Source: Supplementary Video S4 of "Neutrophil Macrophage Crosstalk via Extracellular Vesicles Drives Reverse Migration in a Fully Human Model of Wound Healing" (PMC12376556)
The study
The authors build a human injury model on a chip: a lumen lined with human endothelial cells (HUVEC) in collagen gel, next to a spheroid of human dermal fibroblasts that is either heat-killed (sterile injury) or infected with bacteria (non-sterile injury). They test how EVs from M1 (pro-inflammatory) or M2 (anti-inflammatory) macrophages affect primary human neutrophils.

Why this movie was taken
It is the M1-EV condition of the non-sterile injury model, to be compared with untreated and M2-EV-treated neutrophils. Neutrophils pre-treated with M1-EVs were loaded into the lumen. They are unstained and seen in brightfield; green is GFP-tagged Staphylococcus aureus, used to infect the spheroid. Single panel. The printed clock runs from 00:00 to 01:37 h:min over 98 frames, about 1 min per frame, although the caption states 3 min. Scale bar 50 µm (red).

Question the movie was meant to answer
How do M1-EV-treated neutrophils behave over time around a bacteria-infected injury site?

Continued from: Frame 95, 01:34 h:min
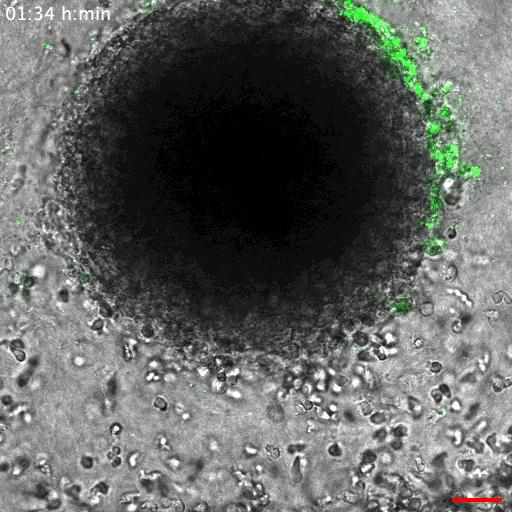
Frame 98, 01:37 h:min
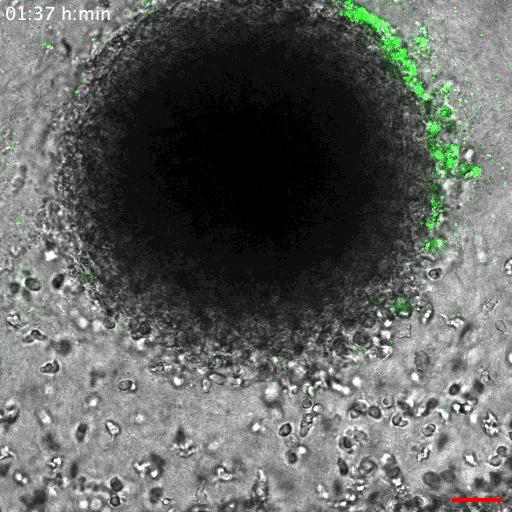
The M1-EV-treated neutrophils end the movie still recruiting and probing, with one more close engagement at the small *S. aureus* cluster. The rounded cell apparently arrested 25 µm away holds until 01:35. At 01:36 an elongated body spans that gap to the cluster, probably the same cell crawling in. By 01:37 a curved cell lies outside again and a crescent-shaped edge underlies the GFP. A neutrophil could be spreading on the bacteria, but overlap isn't excluded.

At the crust's lower end, the pale outline is gone by 01:36 and GFP remains, so the early uptake suggested at 01:34 is unlikely; a rounded cell now waits about 25 µm below. Cells beside the lower crust leave or defocus, while a bright body appears just above the spur.

On the bacteria-poor side, a clearly outlined oval cell shifts about 10 µm across the long-standing GFP-bearing bodies. The total GFP there does not rise, and the signal is too faint to tell whether any moved with the cell, so uptake is only weakly suggested. Neutrophils therefore repeatedly reach infected tissue over 97 minutes, probably guided by shared cues, but show neither a lasting swarm nor obvious bacterial clearance.

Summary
M1-EV-treated primary human neutrophils leave a crowded source region, probably the endothelial lumen, and crawl by repeated shape change through collagen toward a fibroblast spheroid coated on one flank with GFP-tagged *S. aureus*. Known attractants such as bacterial formyl peptides, complement fragments and IL-8 probably bias them, though gradients were not measured.

At 00:00 they thin out toward the spheroid. By 00:13-00:24 they fill the gel below it and advance up the infected flank. Probable single cells cover net distances equal to about 7-9 µm/min, and the first reach the crust by 00:37. Moving cells along the lower infected rim increase about sixfold over the movie, mostly by 00:52. On the lower bacteria-poor rim they more than double again after 00:52.

Recruitment therefore continues while individual contacts turn over. Cells visit the small cluster and the crust's lower end from 00:39, a few arrest for several minutes, and groups form and loosen (00:55, 01:10, 01:34). Overlaps that resembled uptake mostly reversed; one cell tucked against the crust at 01:15 backed out by 01:18. At 01:37 the GFP-marked crust and cluster persist.

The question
M1-EV-treated neutrophils remain highly motile, accumulate around the lower half of the infected spheroid and repeatedly probe bacterial sites, but most engagements are brief. They form no lasting, growing swarm and visibly clear few if any bacteria; total crust GFP does not fall.

The movie answers partly. Infiltration is clear from comparing 00:00 with 00:52 and 01:37. Crust contact is supported at 00:46 and 01:13-01:17, with close association at the small cluster at 01:29 and 01:37. It cannot show what M1-EVs change. The companion M2-EV movie has fewer cells in its gel and GFP also persists there, but it is one recording of a different spheroid. Uptake, killing and NET release are unresolved in unstained cells at different depths. Speeds follow the printed clock; with 3 min per frame they would be threefold lower and the visits threefold longer.

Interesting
Neutrophil numbers do not follow visible bacterial load. Cells favour the nearest margin and accumulate on the bacteria-poor flank, while the upper crust gets only a few brief visitors (00:53-00:56, 01:19-01:22). Distance from the source, fibroblast signals or hidden bacteria could explain this. I am fairly sure of the pattern, not its cause. Rotating the infected flank toward the lumen, or blocking formyl-peptide and IL-8 receptors, would test it.

Small groups start but do not grow. On a chip with patches of killed *S. aureus*, neutrophils accumulate into growing clusters within 30 min (PMC10777075), so LTB4 relay here may be weak or self-limited, or cells may simply cross paths. I am moderately sure of the turnover and unsure of its cause. Labelled 3D tracking against a random-crossing model, with LTB4-receptor blockade, could separate these.

One faint GFP speck among neutrophils on the bacteria-poor side moves about 30 µm between 00:53 and 01:15, while other specks stay put. *S. aureus* lacks flagella (PMC9849799), so neutrophils probably carried or pushed it; this is the best uptake candidate, with moderate to low confidence. The GFP-bearing bodies that cells cover late on that side were there from 00:00, so they are weaker evidence. Neutrophil labelling, confocal stacks and outside-only bacterial staining would distinguish uptake from overlap.

